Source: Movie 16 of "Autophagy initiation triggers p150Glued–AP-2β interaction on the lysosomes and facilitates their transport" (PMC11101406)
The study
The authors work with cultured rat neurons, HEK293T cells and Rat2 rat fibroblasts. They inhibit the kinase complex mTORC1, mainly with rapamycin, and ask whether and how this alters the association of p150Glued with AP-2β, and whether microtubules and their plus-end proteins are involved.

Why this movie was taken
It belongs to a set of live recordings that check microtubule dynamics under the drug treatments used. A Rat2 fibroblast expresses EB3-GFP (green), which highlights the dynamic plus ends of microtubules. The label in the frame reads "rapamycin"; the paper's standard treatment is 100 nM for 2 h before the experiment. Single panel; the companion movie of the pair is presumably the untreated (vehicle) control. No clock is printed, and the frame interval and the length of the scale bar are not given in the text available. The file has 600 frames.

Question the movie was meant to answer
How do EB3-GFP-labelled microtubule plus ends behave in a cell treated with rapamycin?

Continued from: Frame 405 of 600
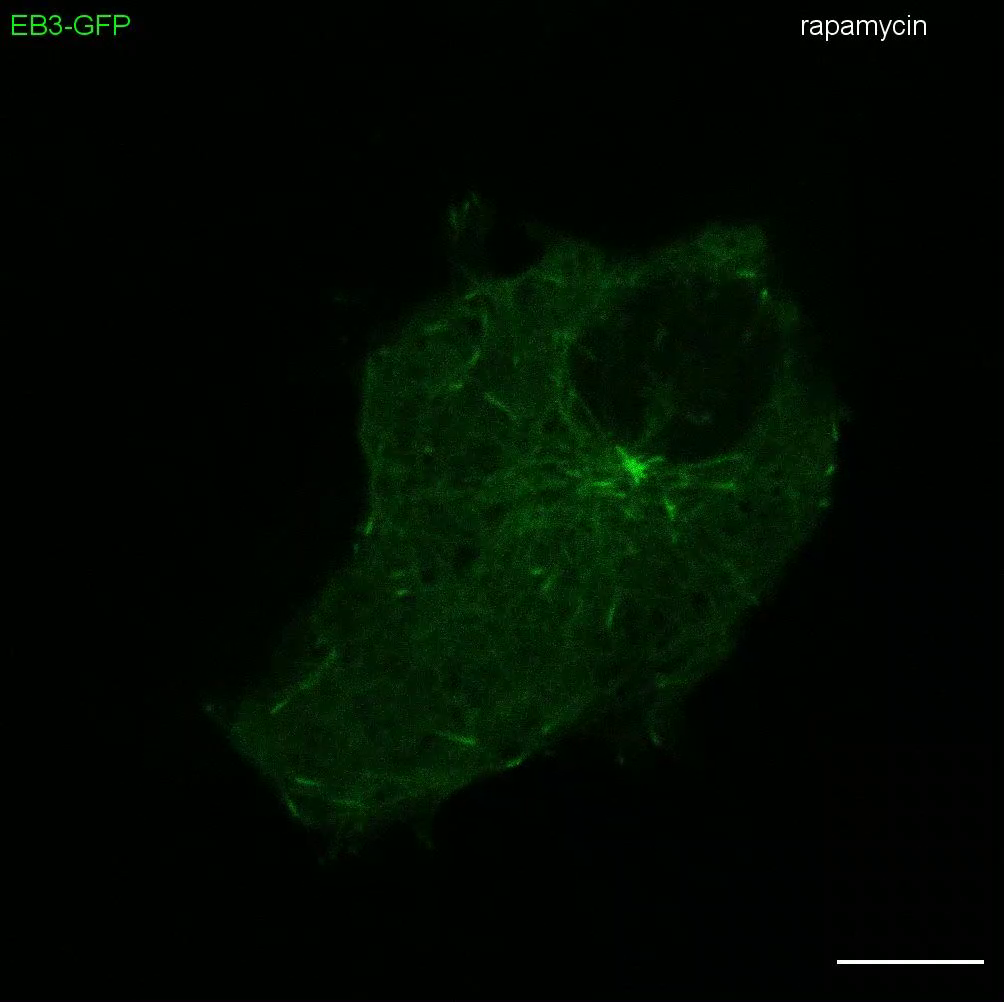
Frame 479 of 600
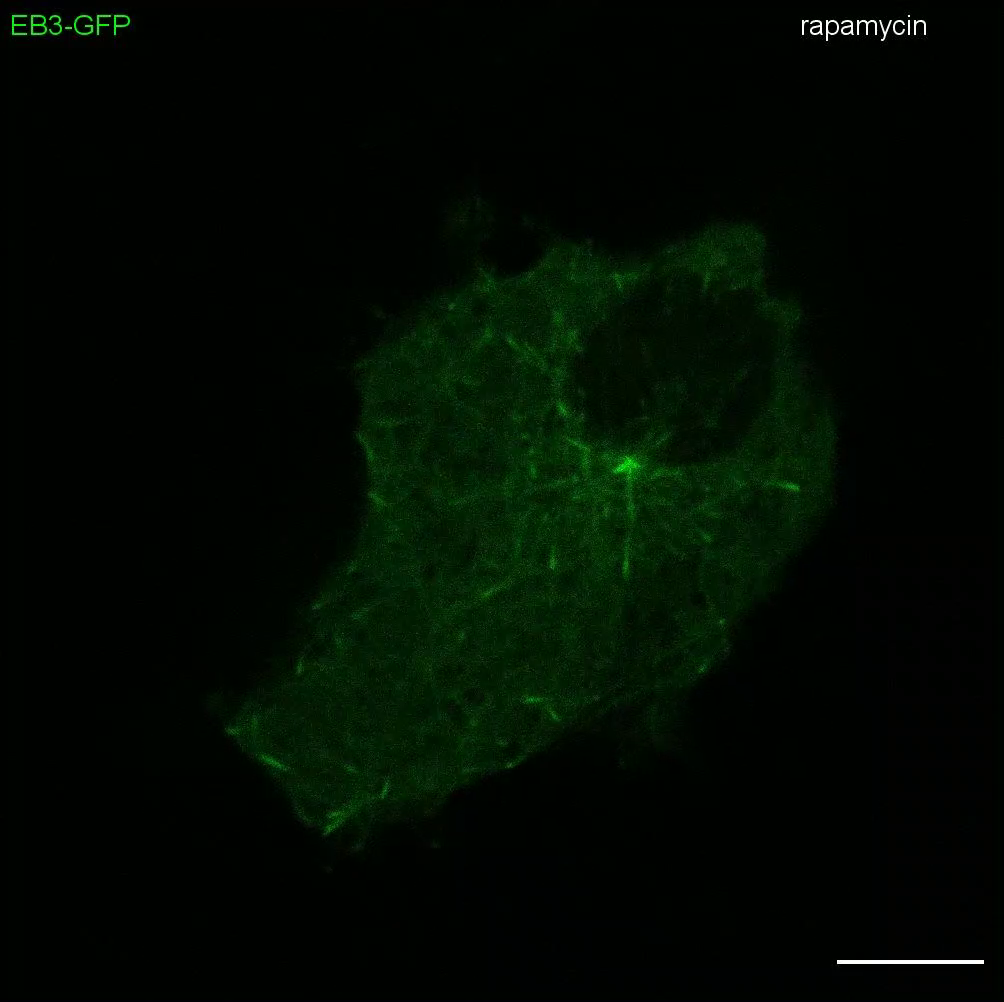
The fibroblast's centrosome sends a broad set of ends outward as its crowded star dims, which fits a star made of many young growing ends better than a focus change alone. A streak first lengthens below the focus and curves. Short EB3 comets then replace it and fan into the cytoplasm below and to the left, before thinning out. One of two neighbouring comets below the focus keeps growing, somewhat faster than most ends in this cell, while its partner fades. By the end a second end has started behind it on the same track, so the long straight line that joins the focus to the bright tip is a leader and a follower plus weakly labelled lattice.

The upper left lobe and the nucleus's left flank briefly fill with short comets, perhaps including rescued or non-centrosomal microtubules. Of the paired streaks beneath the nucleus, the upper advances a little farther before both fade, as do the ends in the notch protrusion and the right border caps, consistent with pausing or catastrophe. Meanwhile, one end approaches the right margin and others gather at the lower tip, so growth under rapamycin continues to renew both centre and periphery.

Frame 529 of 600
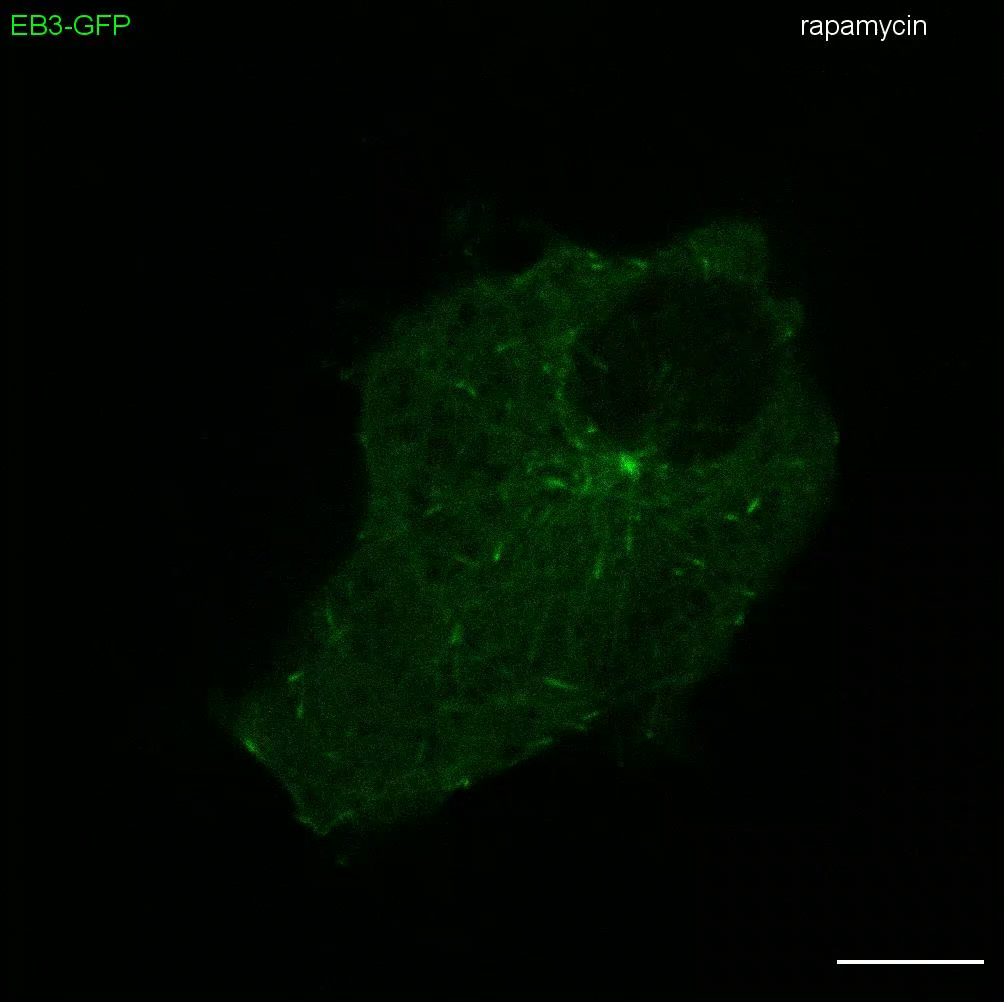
The fibroblast's centrosome keeps seeding while individual ends come and go around it. Below the focus, the leading end advances only slightly more and loses its cap, while the follower stays capped nearer the focus and creeps outward on the same track. Other stubby ends crowd around the core, lengthen into a fan below and to the left, and then thin to shorter, scattered comets, leaving a compact bright focus. This looks like another round of release, but the ends that can be followed leaving the centrosomal region have appeared at a steady rate, no more clustered than independent starts would be. Synchronised nucleation is therefore not shown, although ends inside the crowded core cannot be counted.

A burst of comets briefly crosses the nucleus's lower edge and fades. The end approaching the right margin loses its cap about a comet length short of the edge, consistent with pausing or catastrophe before cortical contact. EB3 also thins at the lower tip, but ends gather along the lower border and beside the notch. The array keeps renewing itself late in the recording under rapamycin; without the control, a change in rate cannot be excluded.

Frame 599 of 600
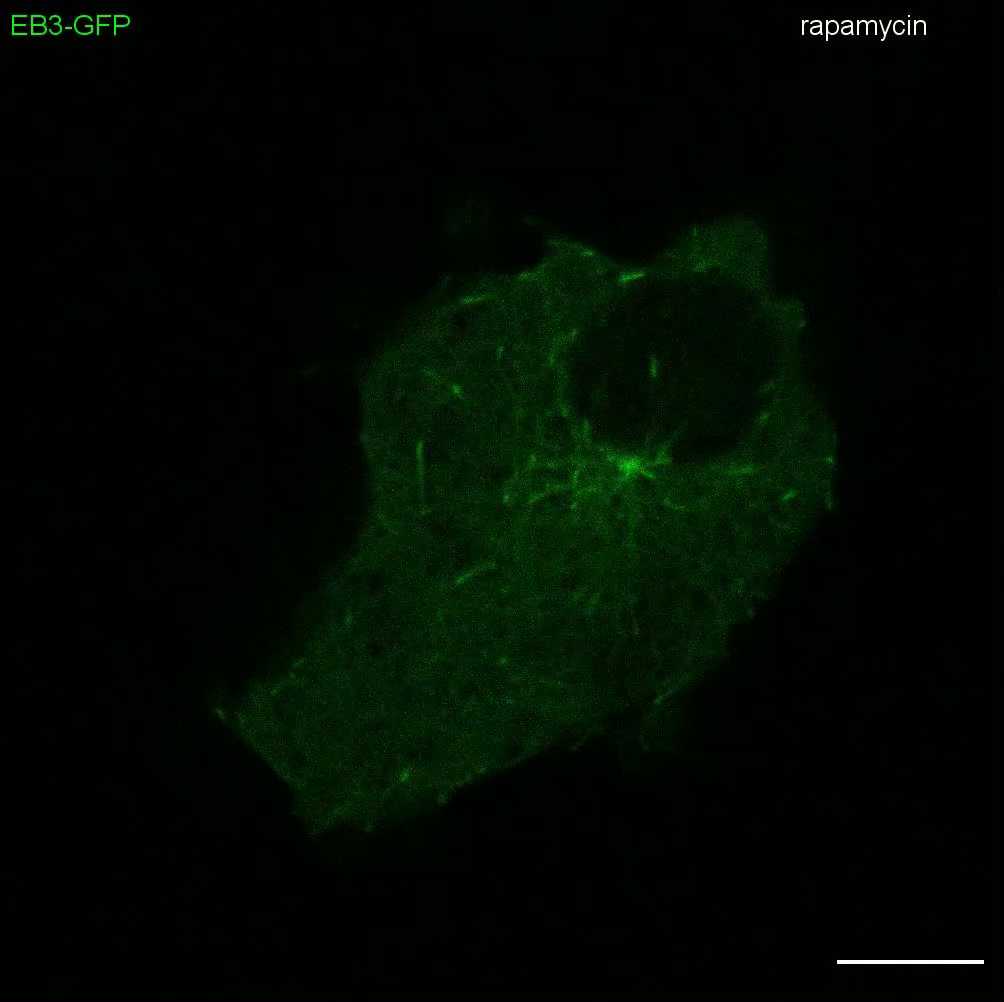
The fibroblast ends the recording with its centrosome still launching plus ends in most directions. After the core broadens into a crowd, EB3 comets fan outward below and then largely fade. Streaks reach the nuclear edge, and curved ones fill the cytoplasm to the left. The focus stays bright while these ends spread, so seeding appears continuous.

Growth speeds differ between ends. Inside the left border, an EB3 spot that had hardly moved starts to grow parallel to the margin, toward the upper lobe, and becomes a long streak as its step increases, as expected if faster growth leaves more lattice in the EB3-binding state. Over the nucleus, another comet brightens but only creeps away from the centrosome.

On the right border, an end travels down along the edge while others arrive from inside, and caps line the margin beside the notch, but the notch protrusion itself stays empty and bright caps thin in the lower lobe. Rapamycin therefore leaves plus-end growth and EB3 loading active throughout; p150Glued is not visible here, and any rate change needs the control.

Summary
The fibroblast renews its microtubule array by adding tubulin at plus ends. EB3 marks the freshly added lattice and is lost as that lattice matures or growth stops. Times are frame numbers because the frame interval is unknown. At frame 1, comets already extend from a bright focus at the nuclear edge, probably the centrosome, to the margins. About three quarters of the ends that can be followed move outward and about one in twenty moves inward. From about frame 145 one end leaves the focus toward the lower right, grows at roughly twice the typical rate, dims briefly around frames 205–217, and a tip resuming at the same point reaches the border near frame 255; other ends follow on its track. Seeding continues to the end. Ends run along the cortex in both directions (frames 33–53), turn back from a border knot (frames 275–305), and lose their caps near the margin. Peripheral caps disappear and return, consistent with pausing or catastrophe followed by rescue or replacement. At frame 599 ends still grow, although fewer bright comets occupy the lower lobe. p150Glued and AP-2 are not visible.

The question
Plus ends in this rapamycin-treated cell still load EB3 and grow, mostly outward from the centrosomal region, from frame 1 to frame 599. Rapamycin clearly does not abolish plus-end growth here. The companion EB3 movie labelled DMSO gives a first comparison, if both were recorded at the same interval and magnification. Median growth is about 0.5% of the drawn scale bar per frame in both cells, and about three quarters of tracked ends head outward in both. Ends were followed for somewhat less time in the rapamycin cell (median 34 versus 44 frames), but its brighter lattice makes tracks easier to lose, so this is not evidence of shorter growth. With one cell per condition, the movies suggest no large change in growth speed or direction but cannot exclude a small one, or a change in catastrophe frequency. They cannot show whether p150Glued's plus-end binding or its association with AP-2 changes.

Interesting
First, the centrosomal output looks like waves (around frames 227, 357 and 479), but the ends that can be followed start at a steady rate, 2–9 per 20 frames, and vary less than independent random starts would. The waves are probably local crowding. My confidence is moderate, because ends inside the bright core cannot be resolved. Faster, higher-resolution imaging with γ-tubulin and a tubulin marker would test this.

Second, successive ends reuse tracks: at least two followers trail the fast end (frames 150–217), and one trails the leader below the focus (frames 475–529). I am fairly sure that paths are shared, but not of the cause. Existing microtubules may guide new ones, or both may follow actin, along which spectraplakins guide microtubules in other cells (PMC3784444). A tubulin and actin label, with spectraplakin depletion, would help.

Third, detected comets fall by about a third over the recording, and the cell's projected area shrinks by only about 4%. The DMSO cell loses a similar share of its comets (about 30%) and both cells dim, so bleaching probably explains most of the decline rather than rapamycin. Bleach-corrected tracking in several matched cells would settle this.

